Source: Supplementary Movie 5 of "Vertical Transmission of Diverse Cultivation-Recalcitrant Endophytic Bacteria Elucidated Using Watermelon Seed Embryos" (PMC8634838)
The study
The authors cut embryos out of stored, dry watermelon seeds, remove the seed coat and perisperm membrane, surface-disinfect the embryos, and ask by culture, microscopy and 16S rRNA sequencing whether bacteria live inside them.

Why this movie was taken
It is one of a series of live bright-field movies of seed washes, seed coat, perisperm and embryo material. This one shows tissue homogenate from surface-sterilized embryos of cultivar 'Arka Manik', ground in filtered sterile water. The caption gives 10 mg per ml; the text describes a milky 100 mg per ml stock viewed after 1:10 or 1:100 dilution. Single panel, 1000× magnification, no stain or fluorescent marker, so colours report no label. Plant cell contents such as plastids, mitochondria and possibly starch grains are expected in the suspension; the paper does not label individual particles in this movie. The printed clock runs from 00:00:00 to 00:00:29, read here as 29 s. No scale bar. The first and last frames show different particle arrangements; whether the stage or focus was moved is not stated.

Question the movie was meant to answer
What kinds of particles are in the embryo homogenate, and how, if at all, does each kind move?

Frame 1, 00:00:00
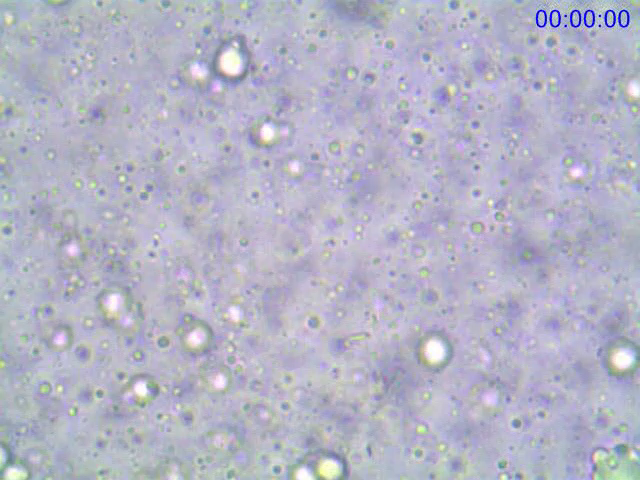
The material is a ground-up watermelon embryo, so cell contents that are normally kept apart now share one drop of water. In cucurbit seeds, the cotyledon cells are known to be packed with protein storage vacuoles and oil bodies, the latter coated with phospholipid and oleosin. Plastids and mitochondria persist in a reduced state, and these reserves feed the seedling after germination. Grinding breaks the walls and membranes and spills all of this, along with any bacteria living inside the tissue.

The homogenate is already well dispersed: no intact plant cells are visible, and countless tiny, mostly round particles lie at different depths among fewer large spheres. The large spheres focus light into bright centres, as strongly refractile bodies do, and are probably oil droplets, some perhaps merged during grinding, or protein bodies. A lumpy cluster at one edge may be aggregated storage material. One short, rod-like particle below the middle of the field has a bacterial shape, but a wall or membrane fragment could look the same.

Without a stain, small organelles, oil bodies and round bacteria cannot be told apart by shape. Movement is the next test: Brownian motion should jiggle small particles more than large ones, shared drift would indicate flow, and sustained independent paths would suggest swimming. This single frame cannot yet show which applies.

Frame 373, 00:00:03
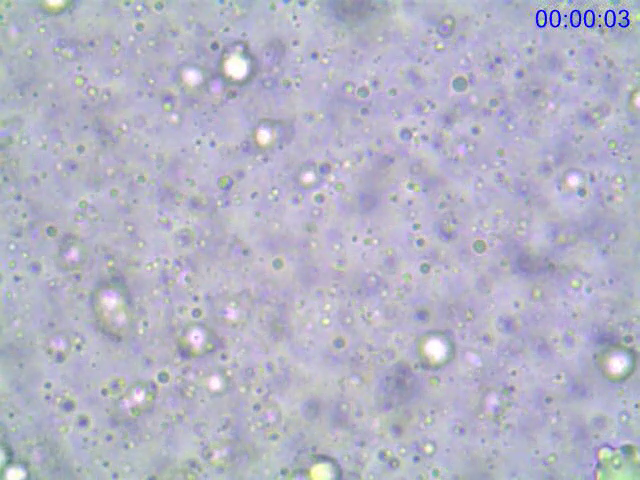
The homogenate is mixing mainly by thermal motion, and how far a particle moves depends on its size. Water molecules strike every body from all sides, and the uneven hits displace small ones most: over short intervals the squared displacement of the trackable granules is about five times that of the largest spheres, and it grows in proportion to time, as a random walk should. In three seconds the granules have changed places and slipped in and out of focus so fully that few can be followed. The largest refractile spheres move less than their own diameter, and one of them and the edge cluster barely move, perhaps because they rest on glass.

A slow drift is added to this. The granules creep toward the bottom edge by roughly half a granule diameter per second, while the large spheres hardly follow. A large body at lower left keeps the smaller bright lobe it had at the start, on the same side, so it is probably two attached bodies.

The rod tumbles almost in place. It foreshortens to a round bright spot by about 1 s, lies side-on again by about 1.5 s and fades between 2 and 3 s. Passive rotation explains this, and it shows that a round particle here may be a rod seen end-on. No particle shows a sustained directed path.

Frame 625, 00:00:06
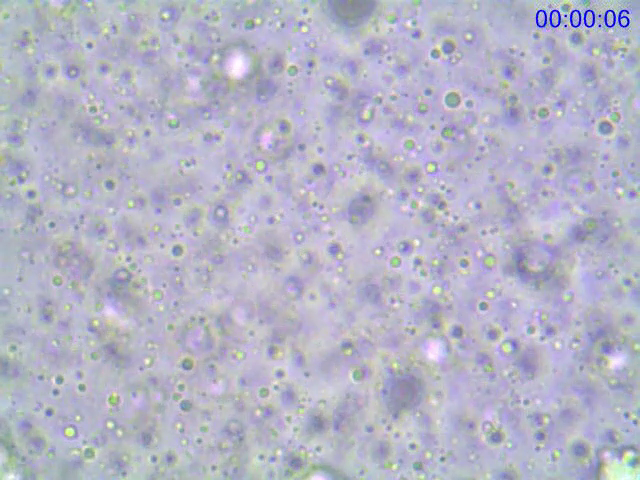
The homogenate now shows another layer of its contents: the plane of focus has shifted, so the change in appearance is not a reaction within the material. The large refractile spheres fade together while staying almost exactly in place, as two broad dark bodies sharpen and a lumpy, ring-like body at right resolves from a blur. Independent diffusion could not make so many separate bodies change focus in step.

The large spheres seem to share a similar depth and are nearly immobile, which fits bodies held near a glass surface. Oil would float and protein bodies would sink, but the focus direction is unknown, so either remains possible. Bright centres depend partly on focus, so they are weaker evidence of composition than I first suggested.

Many small and medium spheres have become crisp here, probably oil bodies or organelles. The medium sphere in the upper right wanders only about its own diameter, consistent with Brownian motion. No particle shows clear swimming, but focus change makes short paths hard to judge.

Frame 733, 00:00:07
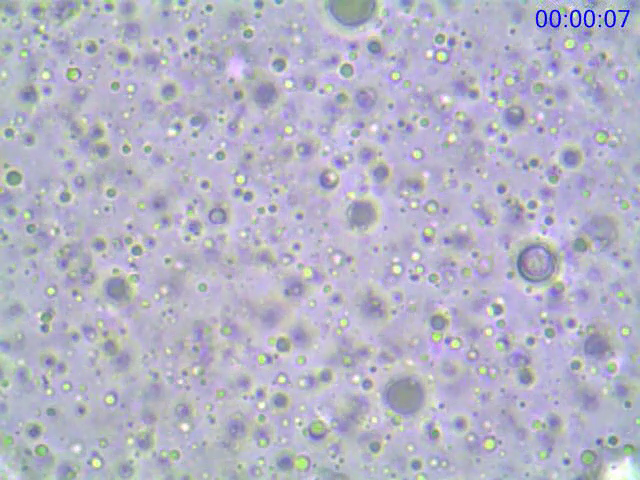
The homogenate holds at least two kinds of large body, and the focal plane, still moving through the drop, now shows them clearly. The ring-like body at right sharpens into a smooth sphere with a double outline and a mottled centre, so the lumpiness I noted was blur. The broad dark bodies become even, sharply edged discs. Even discs suit oil droplets, which surface tension rounds as oil bodies merge. The mottled sphere could be a protein storage vacuole, which in cucurbit seeds often encloses mineral globoids or protein crystalloids, but a different depth or optical ring could mimic that structure.

These large bodies hold position over about a second, while small granules around them keep rearranging. They lie at a different depth from the fading bright spheres, so contact with one glass surface need not explain the stillness; drag on large bodies may suffice. Newly sharp small spheres mostly entered focus rather than travelled there, and none shows a sustained swimming path.

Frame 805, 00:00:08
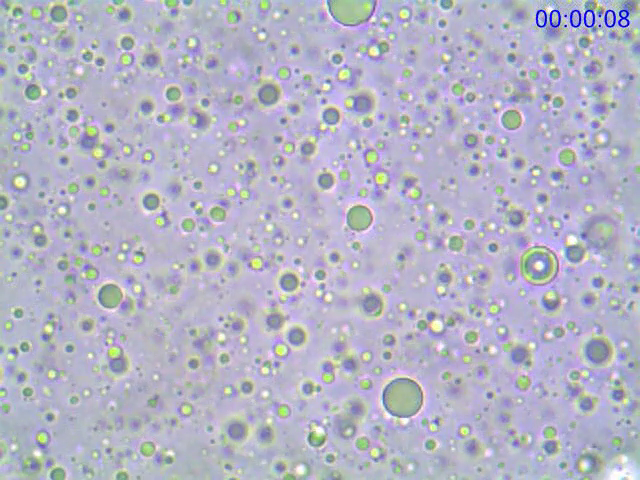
The homogenate behaves like an emulsion with many droplet sizes. As focus continues through the drop, the medium spheres go through the same sequence as the large discs, from dark blur to even, thin-rimmed disc. That shared sequence shows that they bend light more strongly than water. Their smooth, circular outlines suit oil, probably released from oil bodies and partly merged by grinding, although round protein bodies would bend light in a similar way. None of the trackable droplets visibly fuses, perhaps because oleosin or other seed proteins coat them.

The ringed body keeps its concentric outline through these focus changes while its mottled centre turns into a single bright spot, so the mottling was not fixed structure. A large disc nearby stays uniform, so a real core is now more likely. A protein storage vacuole with an inclusion or an oil droplet enclosing water could fit, though lensing may produce the bright spot.

The large bodies shift only slightly, whereas a medium sphere at left moves nearly half its diameter. Several move slightly the same way, so weak drift may add to Brownian motion; no clear swimming appears.

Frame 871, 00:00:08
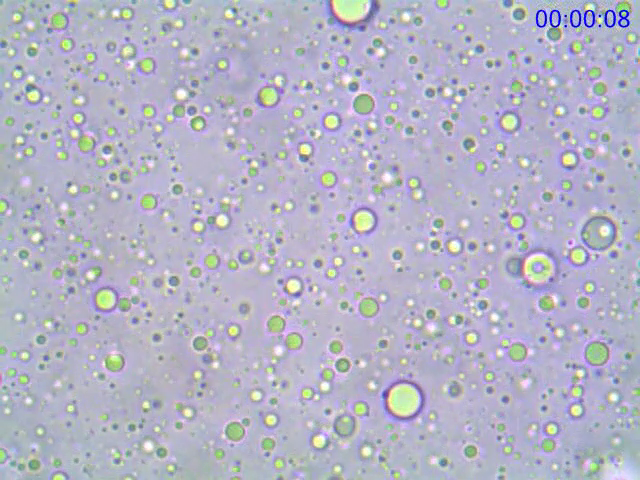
The droplets themselves do not change within this second; the focal plane keeps moving through them and reveals how they bend light. Large discs that were even now have bright centres and dark rims, while medium spheres that were dark become even discs. Bright, even and dark are therefore three views of one body at different focus. Brightness alone cannot say whether the bright-centred spheres at the start were the same material as these discs, because oil and protein bodies both bend light more strongly than water.

The ringed body's core reverses the opposite way: its bright spot dims as the surrounding shell brightens. That favours a less refractile pocket, such as water enclosed in oil during grinding, over a dense vacuole inclusion. A neighbour at far right resolves as a pale, thin-rimmed sphere with an off-centre bright spot, possibly a vacuole holding a globoid.

The large bodies shift by only a small fraction of their diameter, many slightly in the same direction, while fine granules rearrange. No traceable droplet fuses, and no particle clearly swims.

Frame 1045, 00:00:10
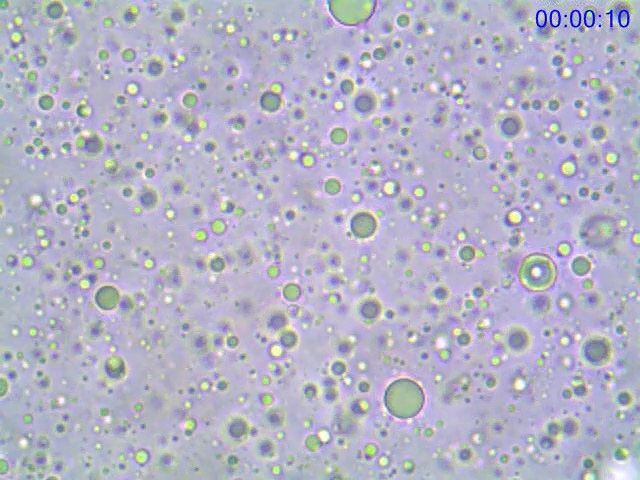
Most of the small refractile bodies are concentrated in a layer near one face of the drop. The focal plane moves on through this layer until, at about 9.5 s, nearly every sphere has a bright centre and almost none is dark, so little lies beyond. It then returns. On the way back, large droplets become even discs again and medium ones turn into dark, haloed blurs, so brightness reports focal depth, not changing content. Seed oil bodies are lighter than water, about 0.92 g per cm3 [PMC6864775], and gather at the top of such suspensions. A crowd of smooth, separate spheres against one face therefore suits floating oil, if that face is the upper one.

The pale sphere at far right passes through a similar reversal to the ringed body: its bright off-centre spot dims to the tone of the surrounding water as its shell brightens, then recovers. That weakens my suggestion of a vacuole with a globoid; both bodies now look more like oil enclosing water, perhaps trapped during grinding.

The large droplets end almost where they started, arguing against fast flow, whereas smaller ones wander farther, as Brownian motion predicts. No traceable droplet fuses, and I see no clear swimming, although the focus sweep could hide small swimmers.

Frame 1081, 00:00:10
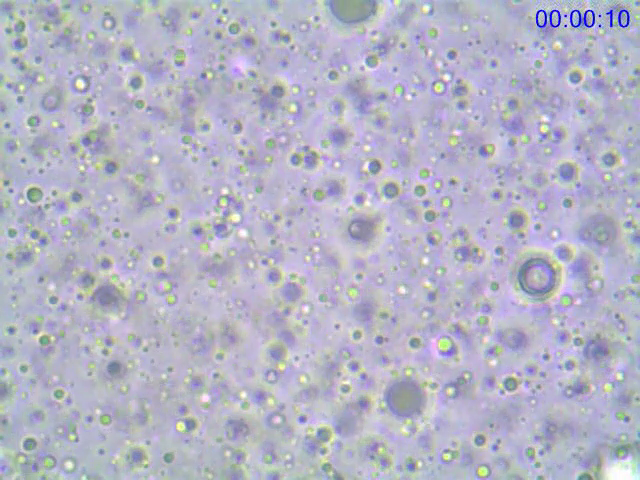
The droplets stay put as the focal plane continues on its return path, in well under a second, into a layer with many small granules and few large bodies. The largest discs turn from even to dark and soft-edged, medium spheres fade to faint shadows, and small bright spheres pass through even to dark. That is the shared focus sequence again, so the oil itself has probably not changed.

Medium spheres fade before the largest ones. Droplets resting against one glass surface could do this, because a larger droplet's centre sits farther from the glass, but small droplets also blur over a shorter depth.

The ringed body's bright spot spreads into a pale core close to the tone of the surrounding water while its shell darkens. This fits oil enclosing water, although spot and shell do not simply reverse oppositely, as I implied earlier.

The large bodies barely shift, and I see neither fusion nor clear swimming; most newly sharp granules probably entered focus rather than travelled here.

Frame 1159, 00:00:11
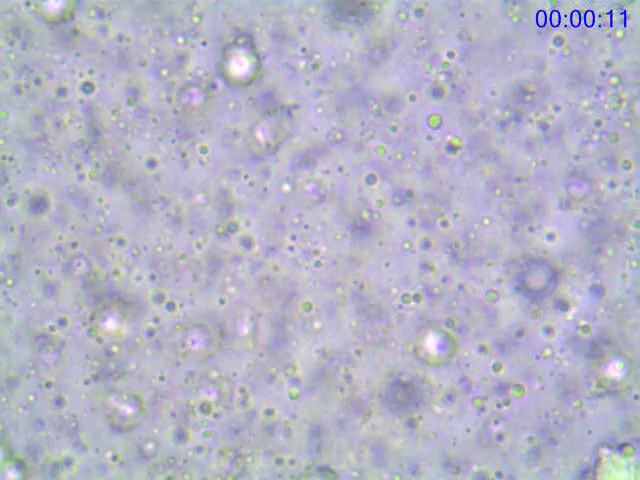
The homogenate holds large bodies at two or more depths, and the focal plane has now moved between them. The large even discs blur into dark shadows while a separate set of large spheres emerges in place with bright centres, probably the layer seen at the start. Opposite contrast puts the two sets on opposite sides of the focal plane if both bend light more strongly than water. One set could lie near the upper glass and the other near the lower. Free oil should float and protein bodies should sink, so the two sets may differ in material, although sticking to glass could also hold oil low.

At lower right, a small bright droplet seems to grow into a large sphere, but it turns even and then dark as the larger sphere's bright spot appears beside it. Two bodies overlapping at different depths explain this better than fusion.

The ringed body keeps its pale core as its shell softens, still consistent with enclosed water. Large bodies barely shift, and no particle clearly swims.

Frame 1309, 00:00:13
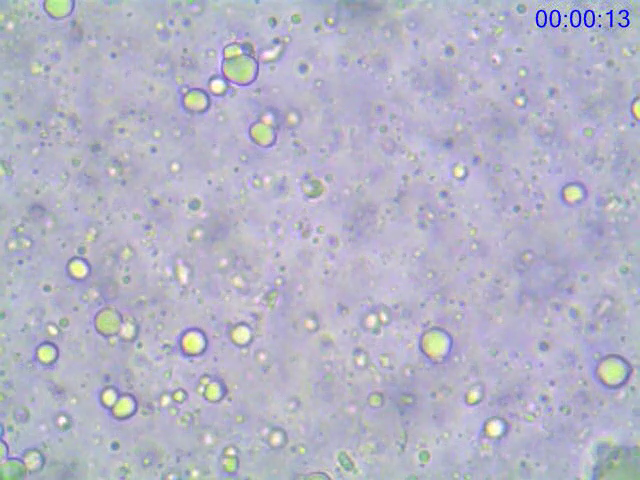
The homogenate's second population of large bodies now comes into focus, and it looks less like free oil than the first. The bright-centred spheres sharpen in place into even, thin-rimmed discs as the first layer and the ringed body fade, so they too bend light more strongly than water. But they are far fewer than the bodies of the first layer, several are attached to one another, and some outlines are slightly flattened or angular. Surface tension should keep free oil droplets this small round, so protein bodies, or oil held in sticky protein, become plausible here.

Several bodies touch or overlap, including a pair at lower left and a large sphere capped by two smaller bodies, yet none fuses. Solid protein bodies would not merge, and coated oil droplets could resist merging; some contacts may also be overlap at different depths.

A few elongated bodies also appear, one near the bottom edge and one beside the capped sphere. They stay where they emerge, so they could be non-swimming bacteria, plastids or fragments. No particle clearly swims.

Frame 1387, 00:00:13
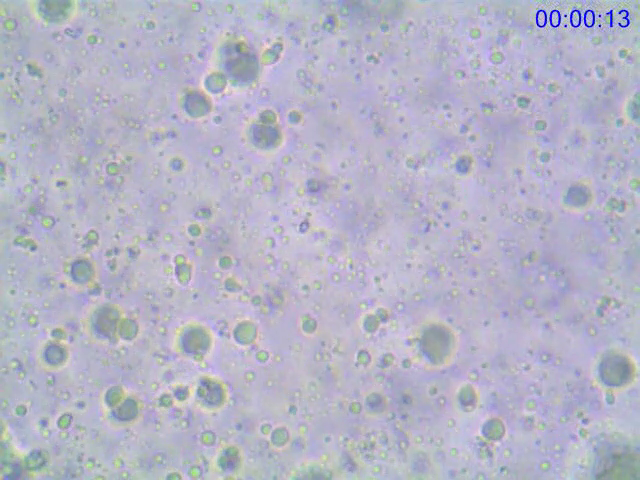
The second set of bodies runs through the same focus sequence as the first, with bright centres giving way to even discs and then dark, haloed ones, while nearly every body holds its place. This shows that they too are more refractile than water, but does not tell oil from protein. Size does not fully set the order: several medium spheres at left and far right darken before the larger sphere right of centre. If the bodies lie near one glass surface, they are probably not all touching it.

The touching pair at lower left keeps its dividing boundary and does not fuse. Nearby, a sphere breaks up optically into a lumpy body with several inclusions or attached granules, possibly a small aggregate of oil and protein.

The elongated body beside the capped sphere now looks lobed, with a larger and a smaller end, as does another left of centre, so joined bodies or organelles become likelier than single rod-shaped bacteria. Neither travels, and nothing clearly swims.

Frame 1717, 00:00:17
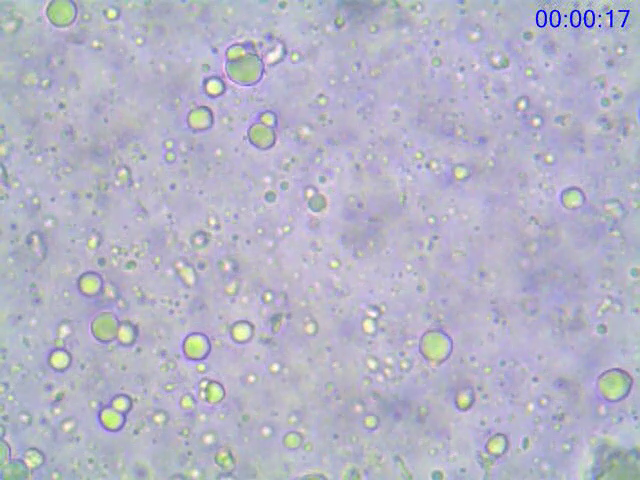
The touching bodies at lower left turn as a unit: the smaller partner swings by about 70 degrees from one side of the larger to the other without parting or fusing. They are therefore truly adherent, not merely overlapping in depth. If they are oil droplets, surface proteins such as oleosin could let them stick without merging; if they are protein bodies, solid contents would explain it more simply. One body near the capped sphere has a rounded-square outline, which suits a solid body better than free oil. Other touching pairs also persist.

The focal plane ran past these bodies until every one was a dark blur and nothing sharp lay beyond, then returned, so this population lies near the face of the drop opposite the first layer. Fine granules sharpened first, then medium bodies, then the largest, as expected if many rest near a common surface. The lumpy body now looks like a smooth sphere with granules at one side.

Most large bodies shift slightly the same way, but unequally: one at far right moves about half its diameter, while a similar-sized one right of centre barely moves. Weak drift plus local sticking could explain this. The elongated bodies only sway in place, and I see no clear swimming.

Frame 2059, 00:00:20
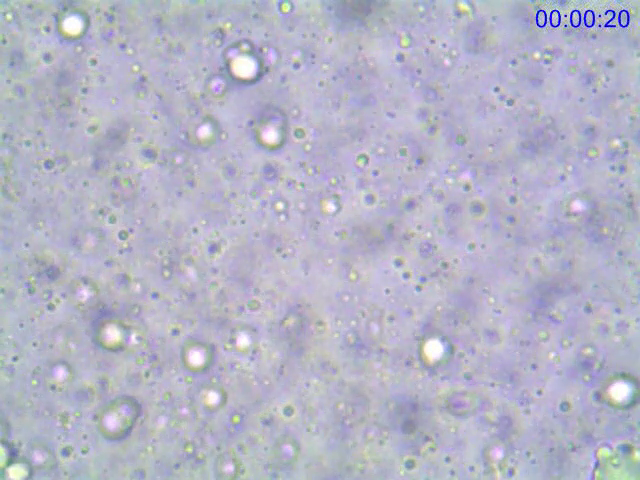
The homogenate's droplets stay separate while the focal plane moves past them into a granule-rich layer. Large discs become bright-centred spheres and smaller ones fade to faint spots, the same focus sequence as before. The lower-left pair blurs into one oval outline, which could look like fusion, but two bright centres persist inside it, so the partners are still adhering without merging.

The cluster at the lower-right edge sharpens into a solid-looking mass with small round bodies along its rim. It is probably an aggregate of oil and protein, or a tissue fragment coated with droplets.

Many droplets creep the same way over these three seconds. One near the upper-left edge moves about half its diameter, whereas the capped sphere and the one right of centre barely move. Free droplets at a similar depth should share a drift, so local sticking to glass or other material remains plausible.

Fine granules rearrange fastest, as Brownian motion predicts. The elongated bodies have blurred or left focus, and nothing clearly swims.

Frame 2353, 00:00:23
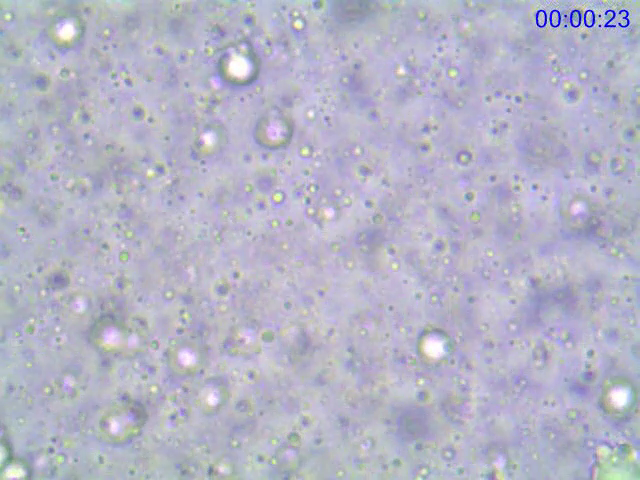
The large bodies now wander mostly independently, while the finest granules still share a slow drift. Between about 20 and 23 s some large spheres shift toward the left edge, others mainly toward the bottom edge and one slightly the opposite way. Two smaller spheres at left each move about half their diameter or somewhat more, whereas one of similar size shows almost no net displacement, as can happen in a random walk. The trackable granules creep toward the bottom edge by roughly half a granule diameter per second beneath their random motion. The capped sphere now shifts slightly too, so I no longer have good reason to call it stuck; the one right of centre still barely moves. Large bodies near a glass face, where flow is slower, would be expected to lag behind suspended granules.

The lower-left pair keeps two unequal bright centres, so it still has not fused. A short chain of dark granules right of centre loosens and is lost within about a second, while other loose groups form elsewhere. This suggests chance neighbours rather than joined bacterial cells, although granules also slip out of focus. A pale oval body near the lower right fades without a visible track, and nothing clearly swims.

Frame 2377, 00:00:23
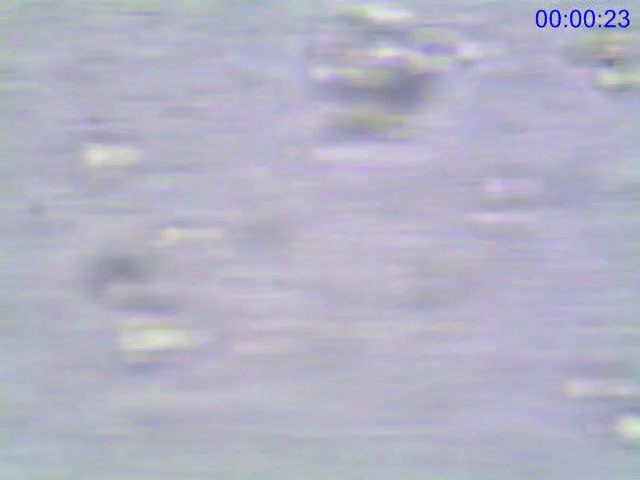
The homogenate itself probably did not change here; the slide was almost certainly moved to a new area of the drop. Bodies of every size streak in parallel toward the left edge, in spurts that slow by the end, while a few specks fixed in the optics stay sharp and still. Brownian motion would separate small from large bodies, and swimming would give individual paths. A sudden flow in the drop is less likely, because large bodies that had barely moved are swept out with everything else.

The arriving area also holds scattered bright bodies, probably oil droplets, and a broad clump with bright and dark parts near the top edge. It is probably another aggregate of oil and protein or a tissue fragment, though smearing hides its structure. The adherent pair and other followed droplets are gone, so their resistance to fusion cannot be followed further, and swimming cannot be judged while the field streaks.

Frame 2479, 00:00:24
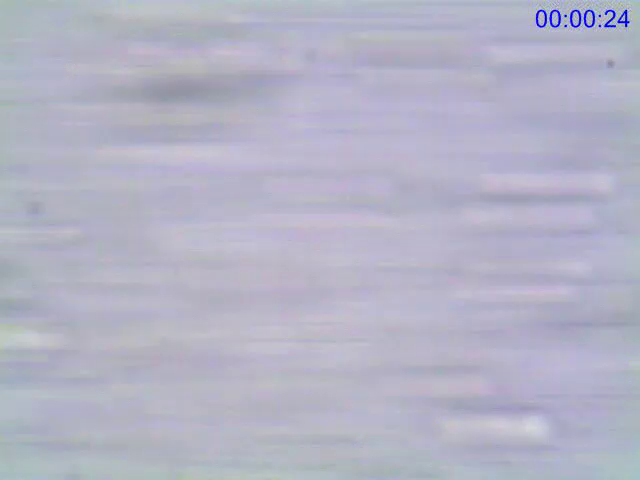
The homogenate contains reserves that grinding did not fully separate. When the slide pauses for under a second, the broad clump resolves into many rounded bodies packed around darker, granular material, with a smaller cluster near the upper-right edge and a lumpy, bright-grained body beside a dark sphere at left. No cell wall outline is visible, so the clumps are probably oil droplets and protein bodies held together by sticky protein or leftover cytoplasm, though a tissue fragment remains possible. Their spheres range from bright-centred to dark, which could reflect different depths or different materials.

During the pause, the clumps and large spheres hold position while the finest granules jiggle and rearrange locally, as Brownian motion predicts. No strong common drift persists, which supports slide movement rather than flow in the drop. No granule clearly swims, but the pause is too short to rule out slow swimmers. The slide is then moved again, and everything streaks toward the left edge.

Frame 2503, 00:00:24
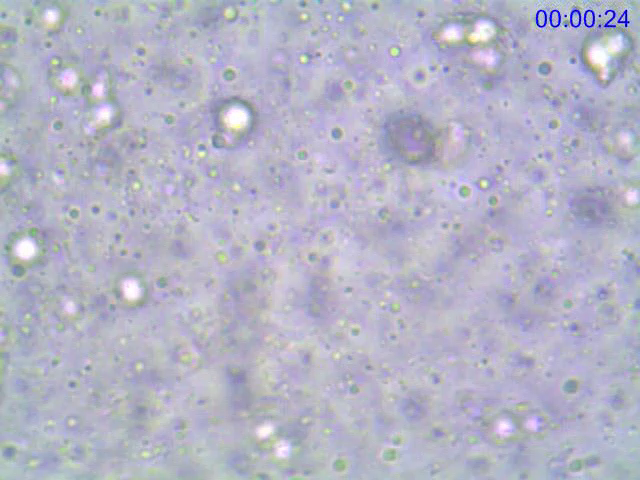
The homogenate looks similarly mixed in this new part of the drop, so the earlier area was probably not unusual: fine granules fill the water among scattered large spheres, with no intact cell in view. As the slide comes to rest, bright spheres and a broad dark body slow and stop together after nearly equal shifts. That common stop supports slide movement, since diffusion or swimming would separate them by size or path.

Several large spheres sit in twos and threes, including a tight group near the upper-right corner, so reserve bodies probably often stay attached after grinding, although overlap in depth could mimic some contacts. A mottled dark body beside a pale one has a dull, pale core inside a darker rim rather than the brilliant centre of similarly large spheres. It could be a protein body, a plastid or a small aggregate, but an oil droplet at another depth could also look dark. A faint, long, dark band left of centre stops with everything else, so it belongs to the sample; it may be an out-of-focus wall fragment or strand.

The granules are mostly round, and no clear rod stands out. With the field only just sharp, neither Brownian motion nor swimming can yet be judged here.

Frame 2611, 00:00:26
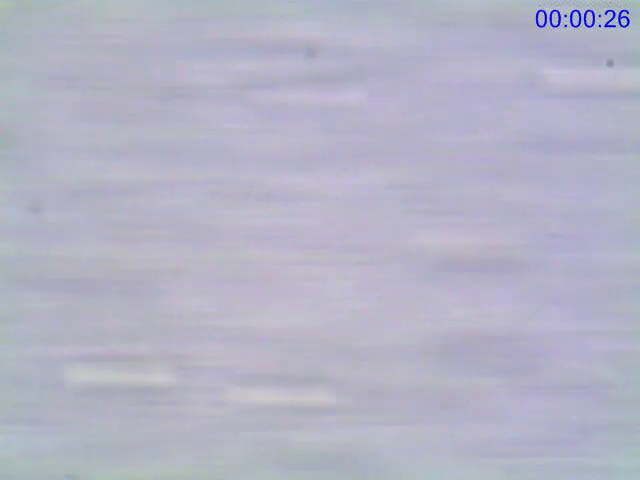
The homogenate stays still long enough here to test motion properly, and it again behaves as a passive suspension. For about a second the large spheres and the mottled body hold position, while fine granules between them rearrange and blink in and out of focus. The granules also creep slowly toward the bottom edge, and a dark sphere nearer the top edge wanders the same way. Two small neighbouring spheres shift about one diameter toward the left edge instead, so random motion is added to the drift. These two may be loosely linked or simply drifting side by side.

The groups of two and three large spheres keep their arrangement, so real attachment is plausible, though large bodies diffuse too slowly for a second to prove it. The mottled body keeps a small pale core inside a darker rim; a coated or water-containing oil droplet, or a protein body, remains possible.

No granule clearly swims. The slide is then moved, smearing bright bodies into parallel streaks of similar length.

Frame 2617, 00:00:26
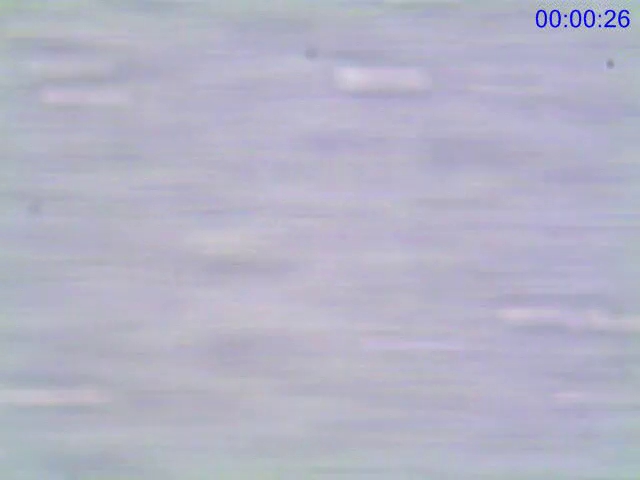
The homogenate shows no visible change of its own here; the slide is still being moved. Four traceable bright bodies, at different heights in the field and probably oil droplets, all shift toward the left edge by nearly the same distance, about a third of the field width, and keep their spacing. Flow in the drop would probably carry bodies at different depths at different speeds, and diffusion or swimming would break up the spacing, so moving the slide remains the best explanation. Their streaks are slightly shorter than before, which suggests the slide is slowing, while specks fixed in the optics stay put.

A new body enters from the right edge as an uneven streak with two bright parts and darker borders. It could be another attached group of droplets or a small oil and protein aggregate, but the smear could also merge separate neighbours. Fine granules are blurred into the background, so neither Brownian motion nor swimming can be judged.

